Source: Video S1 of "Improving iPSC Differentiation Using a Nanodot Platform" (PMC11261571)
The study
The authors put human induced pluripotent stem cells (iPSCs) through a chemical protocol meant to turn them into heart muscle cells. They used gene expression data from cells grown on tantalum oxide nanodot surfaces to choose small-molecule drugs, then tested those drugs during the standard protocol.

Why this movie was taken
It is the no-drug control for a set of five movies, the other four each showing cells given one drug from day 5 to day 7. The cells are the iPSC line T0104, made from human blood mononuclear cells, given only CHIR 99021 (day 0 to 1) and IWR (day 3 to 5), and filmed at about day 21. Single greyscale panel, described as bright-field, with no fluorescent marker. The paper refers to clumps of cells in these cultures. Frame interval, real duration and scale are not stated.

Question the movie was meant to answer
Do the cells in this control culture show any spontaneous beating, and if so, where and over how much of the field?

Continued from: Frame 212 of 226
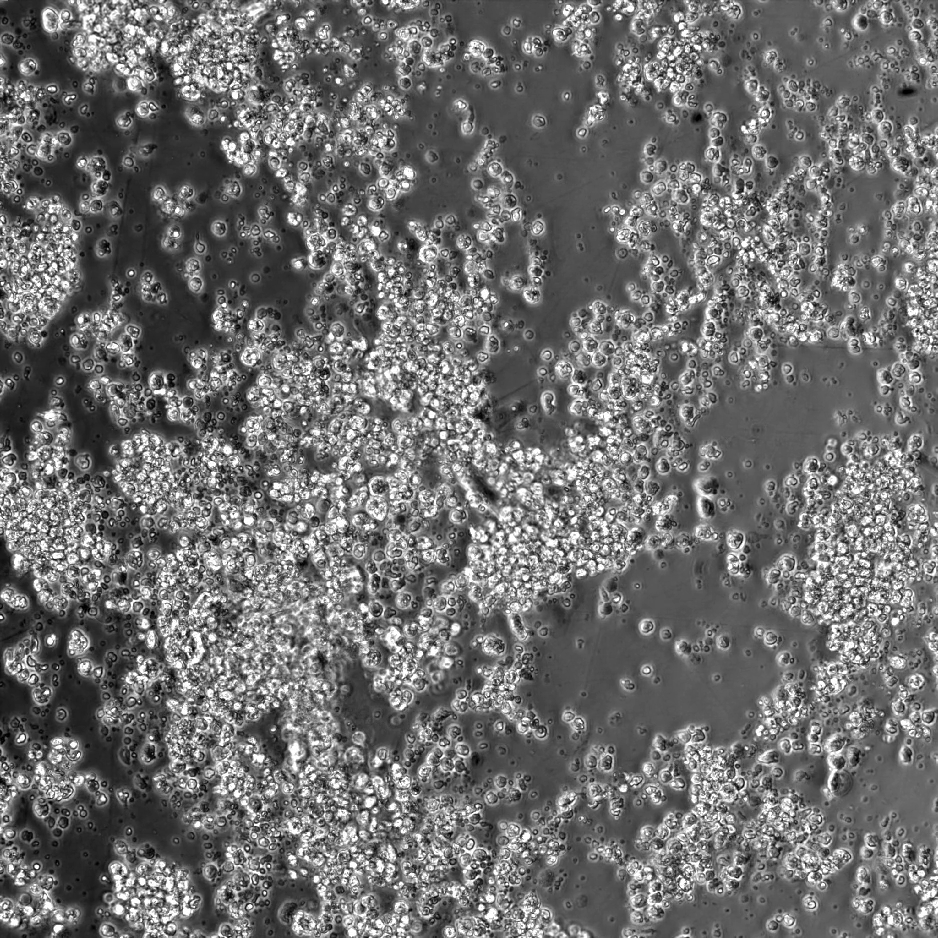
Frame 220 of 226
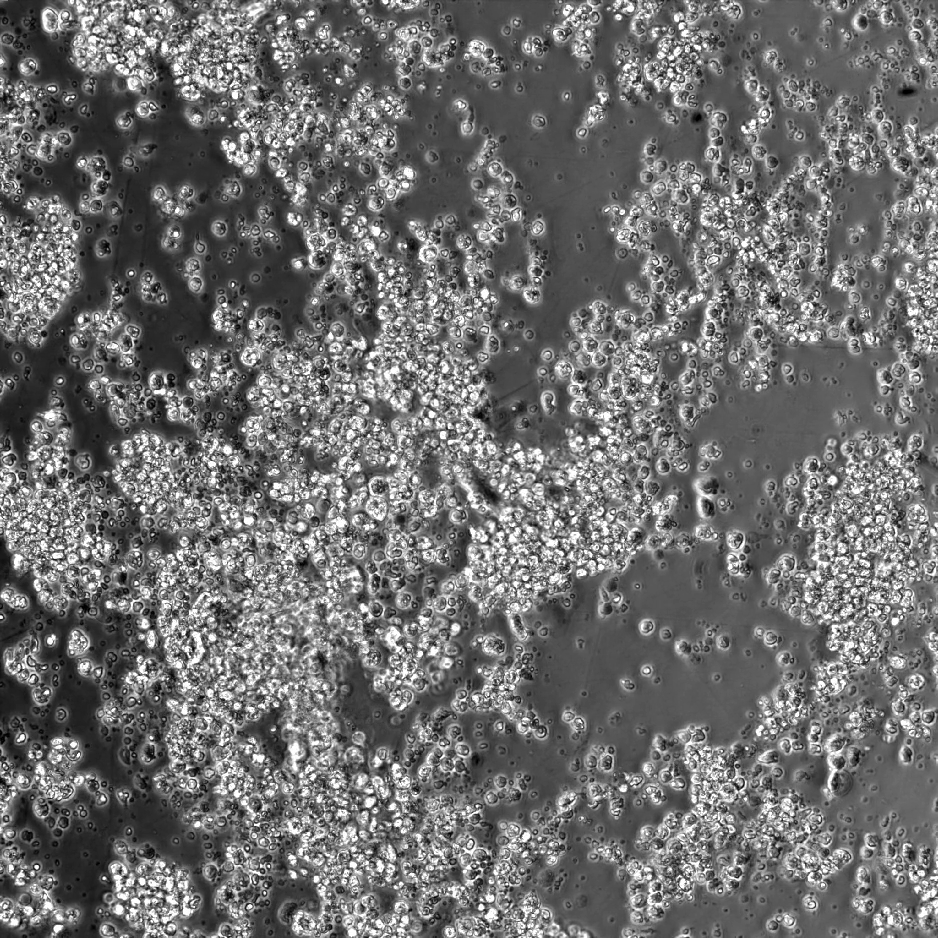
The two sites move in opposite phases. Around the central strand the tissue relaxes: the displacement falls from more than four fifths of its peak at frame 212 to between about two fifths and three fifths at frame 220, as the clumps ease back from the strand and the cleft lengthens. The edge clump meanwhile shortens, and reaches its furthest point by about frames 219 to 220, with the same size and direction as in its earlier beats.

One site lets go while the other pulls, which is the clearest sign so far that they are not driven by one impulse, one shared tug or movement of the dish. In general, gap junctions carry the impulse from cell to cell and synchronise coupled cardiomyocytes (PMC9031673); here the gaps and the many rounded, probably passive or dead cells between the sites may break that path, though coupling is not measured. Other clumps remain still.

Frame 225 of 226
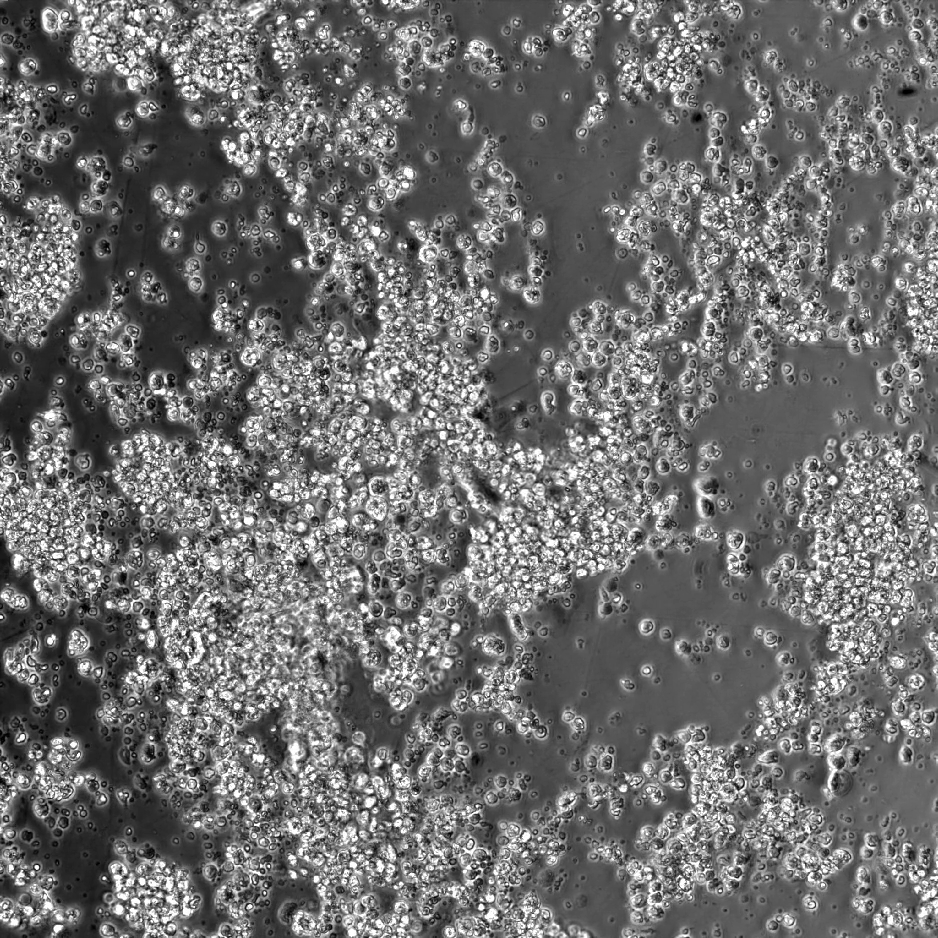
The tissue around the central strand is still relaxing as the movie closes: its displacement falls from between about two fifths and three fifths of the peak at frame 220 to roughly a quarter to a third at frame 225. The edge clump has just passed its furthest point and is starting to return. Neither reaches rest, so these last beats are cut off before they are complete. Other clumps stay still.

Overall, the control shows spontaneous, repeated contraction at two separate sites. The central patch beats three times, beginning near frames 57, 130 and 200, and was relaxing from an earlier beat when filming began. The edge clump beats three times, beginning near frames 38, 129 and 212. Without a frame interval, these cannot be turned into beat rates. The two Wnt switches alone probably left a few small groups of cardiomyocytes here, too poorly joined to share a rhythm. Quiescent cardiomyocytes elsewhere cannot be excluded without a marker.

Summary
CHIR 99021 raises Wnt signalling to push iPSCs into mesoderm, and IWR then lowers it to permit the cardiac path. In general, the resulting cardiomyocytes fire spontaneously, contract through calcium-activated sarcomeres and pass the signal on through gap junctions. Here most cells are rounded, refractile and clumped, with gaps between them, and most stay still. Two separate sites contract repeatedly.

The first is the tissue around an elongated strand between two central clumps. It is relaxing from an earlier beat when filming starts and reaches rest by about frame 10. It then contracts three times, beginning near frames 57, 130 and 200, with almost the same size and shape each time. Cells across the cleft from the strand are pulled about half a rounded cell's width toward the strand's upper end, and the upper clump is drawn in from the other side. Most of the shortening takes four to six frames. The tissue stays near its peak for several frames and returns about 30 frames after onset, near frames 87 to 90 and 160; the last return is unfinished when the movie ends.

The second site is a clump cut by the field edge, where contractions begin near frames 38, 129 and 212.

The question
Yes, this control beats spontaneously, at two sites. The central patch covers about 6% of the field and the visible part of the edge clump about 1%, although the exact figures depend on how small a movement is counted. The movements repeat, reverse fully in the completed beats, and close on the strand from both sides, while other clumps and loose cells show no matching motion; drift or focus cannot explain that. In the companion movies of drug-treated cultures, beat-like motion reaches roughly half to two thirds of the field in three, and none appears in the fourth. The control is therefore a weak, patchy beater rather than a silent one, with the caution that the files carry no labels and their scales may differ.

The movie answers where and how widely clearly for visible motion, but only partly for cardiac beating. No marker identifies cardiomyocytes, the missing frame interval prevents a beat rate, and quiet or weak cardiomyocytes could lie under the rounded cells. One field cannot represent the whole culture.

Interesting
First, the two sites keep different times. The edge clump leads the central patch by about 19 frames, then starts within a frame of it, then follows by about 12. Central intervals are about 72 and 70 frames; edge intervals are about 91 and 83. I am confident of the timing. Separate pacemakers without working electrical contact are the likely cause, but that is inferred. Calcium or voltage imaging over a wider field, with pacing at one site and staining for cardiac troponin T and connexin 43, would test it.

Second, the central patch is steady. Three beats of equal size suggest that the same cells are recruited each time, pulling against elastic attachments that bring the tissue back. An earlier beat probably began about 23 frames before filming, which would make the first interval near 80. Longer timed recordings would show whether the pace really settles.

Third, relaxation is several times slower than shortening. In other work, single human iPSC-derived cardiomyocytes also relaxed more slowly than they contracted, though usually by a smaller factor (PMC3984432). Here the return also comes in steps, repeated from beat to beat. Slow calcium removal, groups of cells that let go at different times, or recoil of matrix and heaped cells could explain this. Simultaneous calcium and motion imaging, before and after gently washing away loose cells, would help separate them.

